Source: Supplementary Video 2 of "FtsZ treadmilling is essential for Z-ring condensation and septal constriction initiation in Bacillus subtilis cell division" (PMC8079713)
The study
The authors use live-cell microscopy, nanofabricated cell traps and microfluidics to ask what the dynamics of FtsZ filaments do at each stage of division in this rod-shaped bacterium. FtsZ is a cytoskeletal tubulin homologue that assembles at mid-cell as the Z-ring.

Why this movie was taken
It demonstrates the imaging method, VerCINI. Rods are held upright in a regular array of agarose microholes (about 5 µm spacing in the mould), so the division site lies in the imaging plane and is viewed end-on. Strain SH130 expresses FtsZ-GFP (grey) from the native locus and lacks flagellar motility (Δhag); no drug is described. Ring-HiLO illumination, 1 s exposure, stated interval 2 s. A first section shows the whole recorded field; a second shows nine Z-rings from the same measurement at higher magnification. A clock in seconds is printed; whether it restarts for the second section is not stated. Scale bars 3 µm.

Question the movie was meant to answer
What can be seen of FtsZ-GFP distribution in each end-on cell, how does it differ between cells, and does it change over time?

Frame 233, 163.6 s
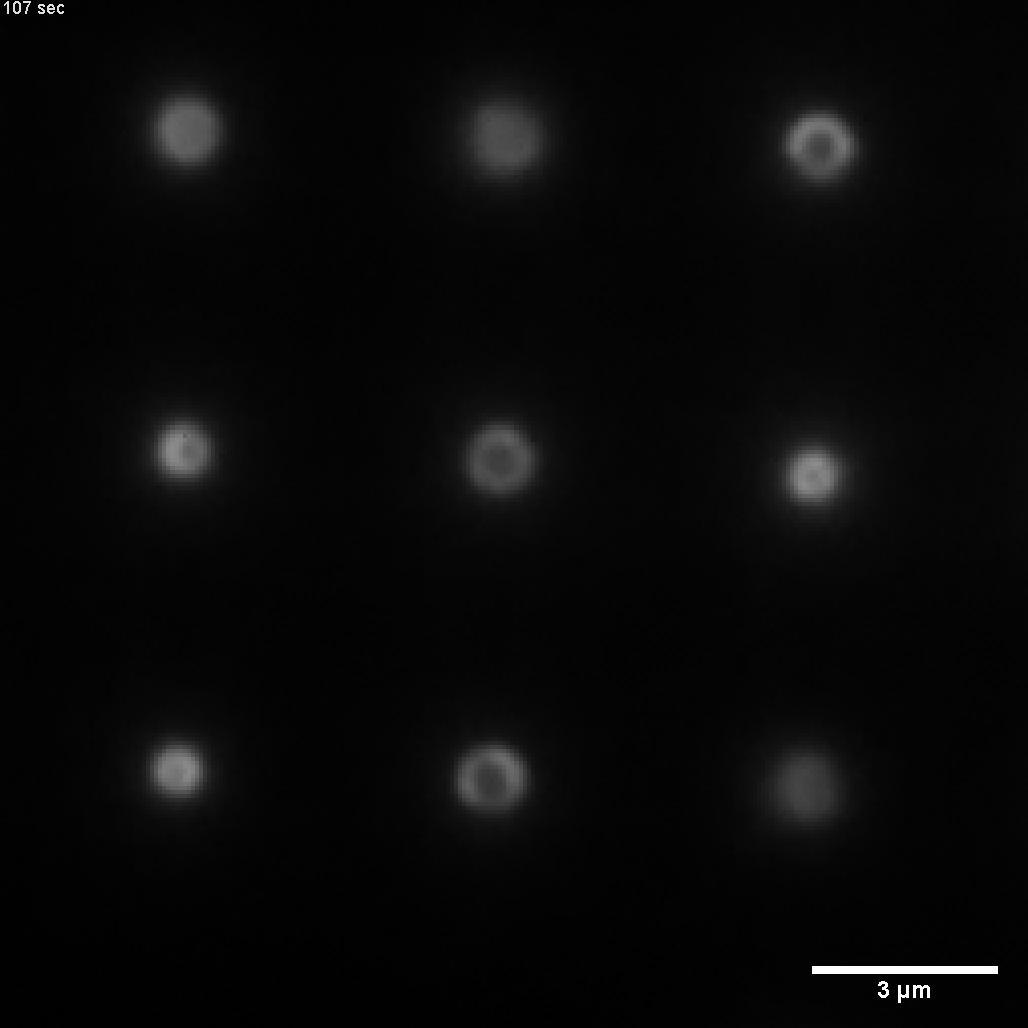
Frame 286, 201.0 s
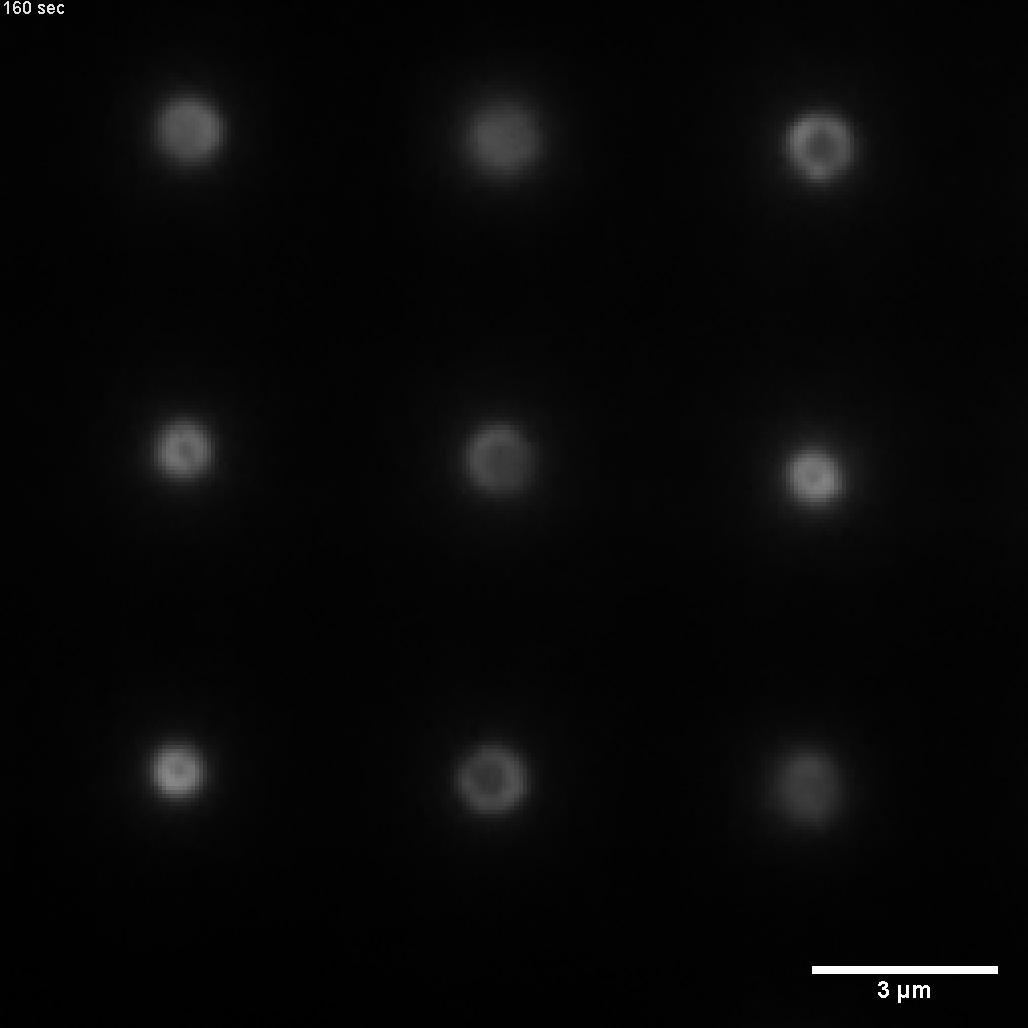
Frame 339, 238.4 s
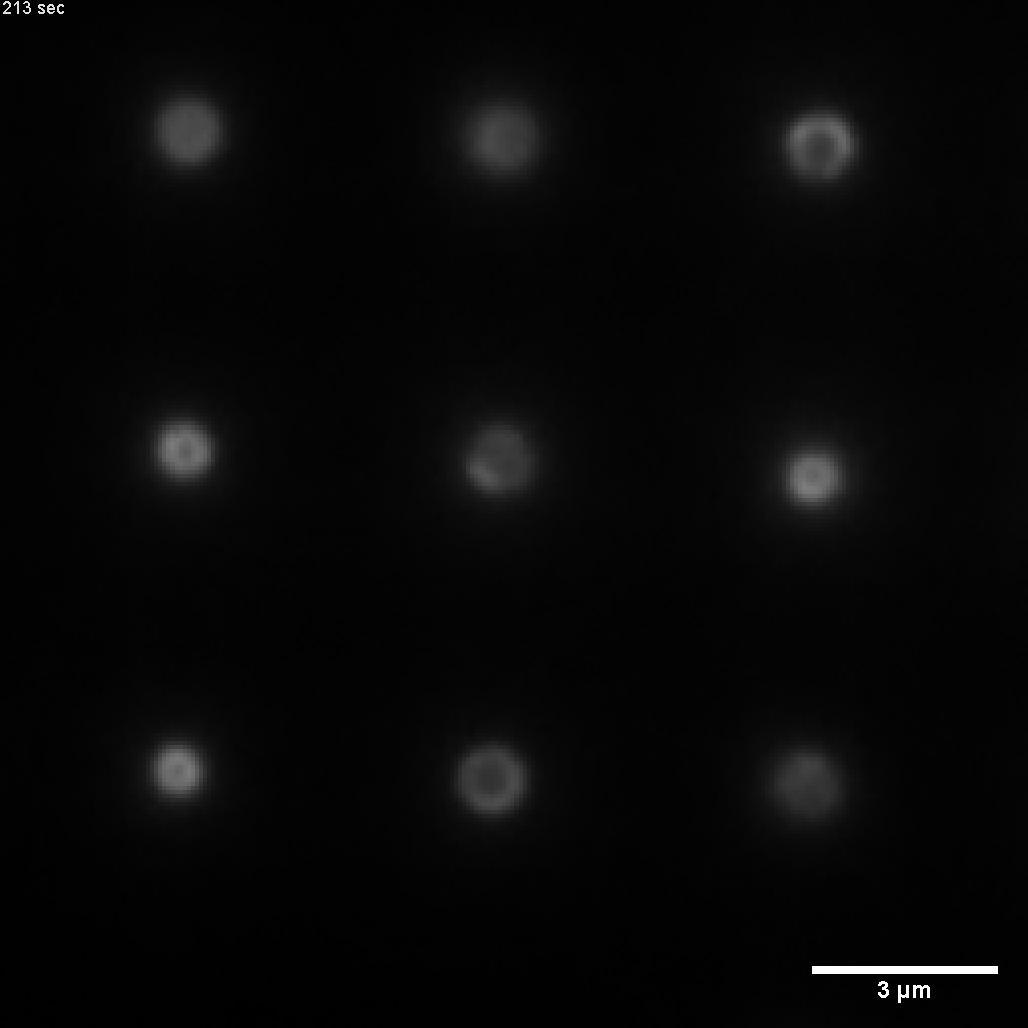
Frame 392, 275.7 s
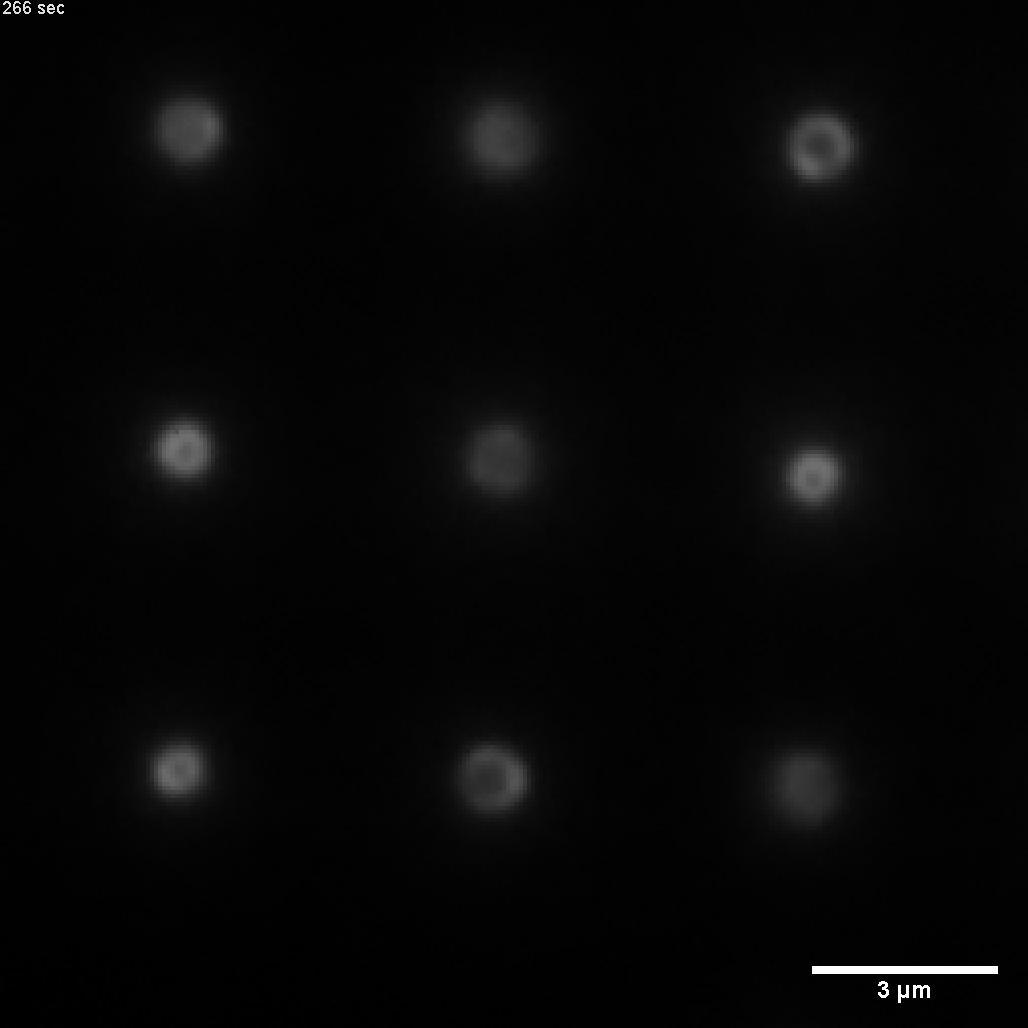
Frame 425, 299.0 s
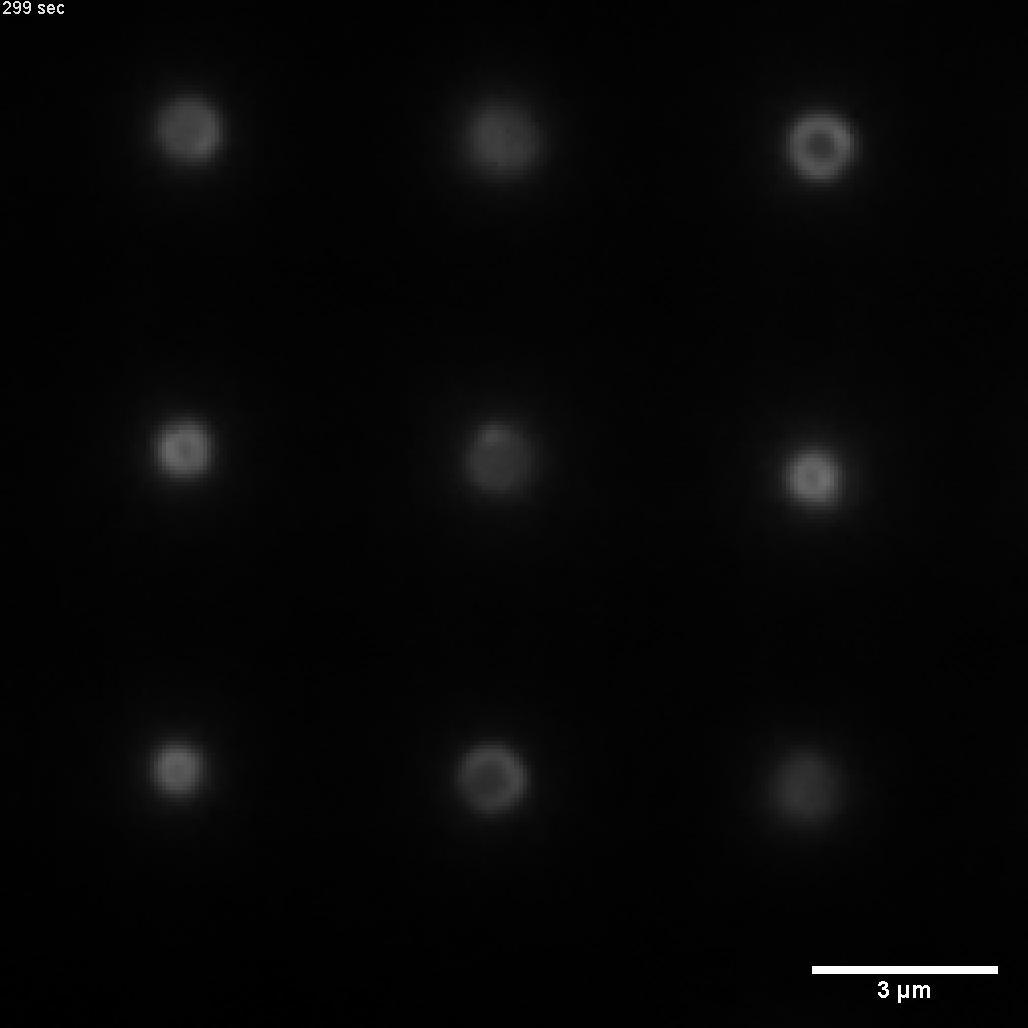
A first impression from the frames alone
FtsZ-heavy arc may travel about three quarters of the way round one mature ring, clockwise throughout. Two partial movements noted separately appear to join. The heavier arc is on the upper left shoulder near clock 195 s, over the top near 202 s, on the upper right near 213 s, along the right side near 229 s, at the bottom near 239 s and at the lower left by about 250 s. A midline circumference of about 2.7 to 3 µm (inferred from the 1.1 µm outer width) gives about 2 µm in 55 exposures, or 40 nm per exposure, which is about 20 nm/s at the stated 2 s interval. Treadmilling FtsZ is known, but individual subunits exchange within seconds, so a dense group lasting some 110 s would be a coherent treadmilling bundle or a travelling density wave. The patch seems to speed up and slow down, and a second patch is sometimes present, so successive unrelated patches could imitate one track. The summary says no patch was followed right round a cell; this is the closest case.

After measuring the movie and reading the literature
FtsZ patch's long lap is probably stitched together
In one bacterial division ring a bright FtsZ patch makes two clockwise runs with a stall between them, and a single lap of three quarters of the ring could not be told from chance joins; the paper already plots tracks about as long.

The claim is that one dense arc of FtsZ travels about three quarters of the way round a full-width Z-ring, clockwise throughout. The test it needs, a continuous band beyond chance, came out against it or undecided. In 0 of 7 rings, this one included, did the best long path exceed phase-randomised surrogates over the recording (this ring p=0.30). The test is weak, since planted bands overlap the null. The other needed test, sparse labelling of one patch, cannot be run on this movie.

What is seen, in one ring and one episode, is two clockwise runs. In frames 323-335 the brightest patch moves from the upper left over the top to the upper right. In frames 350-376 a patch moves from the upper right down the right side to the lower left. Together they make about 268 degrees, or 1.9 um, in about 52 frames, so the reader's positions and distance are good. Run 1 is marginally above surrogates in its own window (p=0.011), run 2 is not (p=0.098), and neither stands out movie-wide.

Between the runs, for about 15 frames, the patch stalls and slips back: its maximum goes from 330 to 306 degrees and its leading edge from 24 to 0. A second patch of similar brightness moves counter-clockwise down the left side. So "clockwise throughout" is wrong. In favour of one pausing bundle, the signal never falls below the ring mean, but a counter-clockwise path in the same ring does that better.

Treadmilling as the cause is inferred here. Video 5 rings show similar criss-crossing bands, one of four with a comparably long one, and in Video 7 moving bands become vertical after PC19 in four of four rings. This ring had no drug.

Speed depends on an unresolved disagreement: the clock and Methods give 1 s per frame, the legend 2 s. The joined track is 36 or 18 nm/s; both fit the published range (median 27).

A long-lived travelling patch is already in the source paper. It plots distances to about 3.5 um and lifetimes to about 120 s, shows such bands in Fig. 1f and Supp. Fig. 7b, and traces one of roughly three quarters of a turn with an opposing track crossing it. Its simulations show that crowding hides filaments and shortens measured lifetimes, so the break here may also be apparent. Single-molecule work in S. pneumoniae shows subunits staying put for about 12 s while bundles move on.

Verdict: ordinary bidirectional treadmilling, with the lap probably stitched from two runs. Only a pause-and-resume in a mature ring, possibly one object, is left as new.

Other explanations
(1) One coherent bundle that pauses and resumes over about 270 deg, about 22% likely. For: above-mean signal throughout; within the paper's reported tails (processivity to about 3.5 um, lifetime to about 120 s). Against: stall, slight reversal, second patch, and 0 of 7 rings beyond the null. 
(2) Ring-wide travelling density wave, about 3%. Against: opposite-moving patches at the same time. 
(3) Focus, tilt, drift or display artefact, about 3%. Against: refitted centre, opposite motions in the same frames, arrest by PC19 in a sister movie. 
(4) Patches brightening in place only, about 2%. Against: run 1 is a clear diagonal. For: run 1 is not exceptional movie-wide (p=0.33) and run 2 is not above the null.
Frame interval is unresolved: the clock gives about 1 s per frame, the legend 2 s, Methods 1 frame/s for 2 min. Joined track 36 or 18 nm/s; runs 67 and 48, or 34 and 24. All lie within the published range, though 67 would be in its upper tail.

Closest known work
Nearest: PMC8079713 (source, opened). Same strain, method and motion; distances, lifetimes and a near three-quarter-turn track are plotted. Left over: only the pause-and-resume of a patch meeting an opposing one in a mature ring, seen in 1 ring and not shown to be one object. 
PMC6386697 (opened): vertical S. pneumoniae mature rings; FtsZ bundles move in both directions at 30.5 nm/s, mean processivity 515 nm (one fifth of the circumference), lifetime 17 s, single-molecule lifetime about 12 s. Species and typical run length differ. 
PMC10994842 (opened): PBP2B single molecules in vertical B. subtilis reverse and pause; different protein. 
PMC5485650 and PMC5973810 (ids from memory) could not be opened, so not checked.

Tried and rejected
A fixed-centre kymograph at radius 21 px smeared the bands; replaced by a blurred-annulus fit refitted through time. 
Long-path score as evidence for one track: rejected, because 0 of 7 rings exceed the null and the sparse central ring, with near-vertical bands, scores 1.85, higher than this ring. For the same reason the Video 5 score is not used as proof of repetition. 
Choosing between 1 s and 2 s per frame by autocorrelation and best-line speed against Video 5: medians overlap (14 and 26 nm per frame in two rings here; 11-22 in Video 5), no decision. 
Kymographs of the small or defocused rings (fitted radius 15 px or less) were not interpretable.

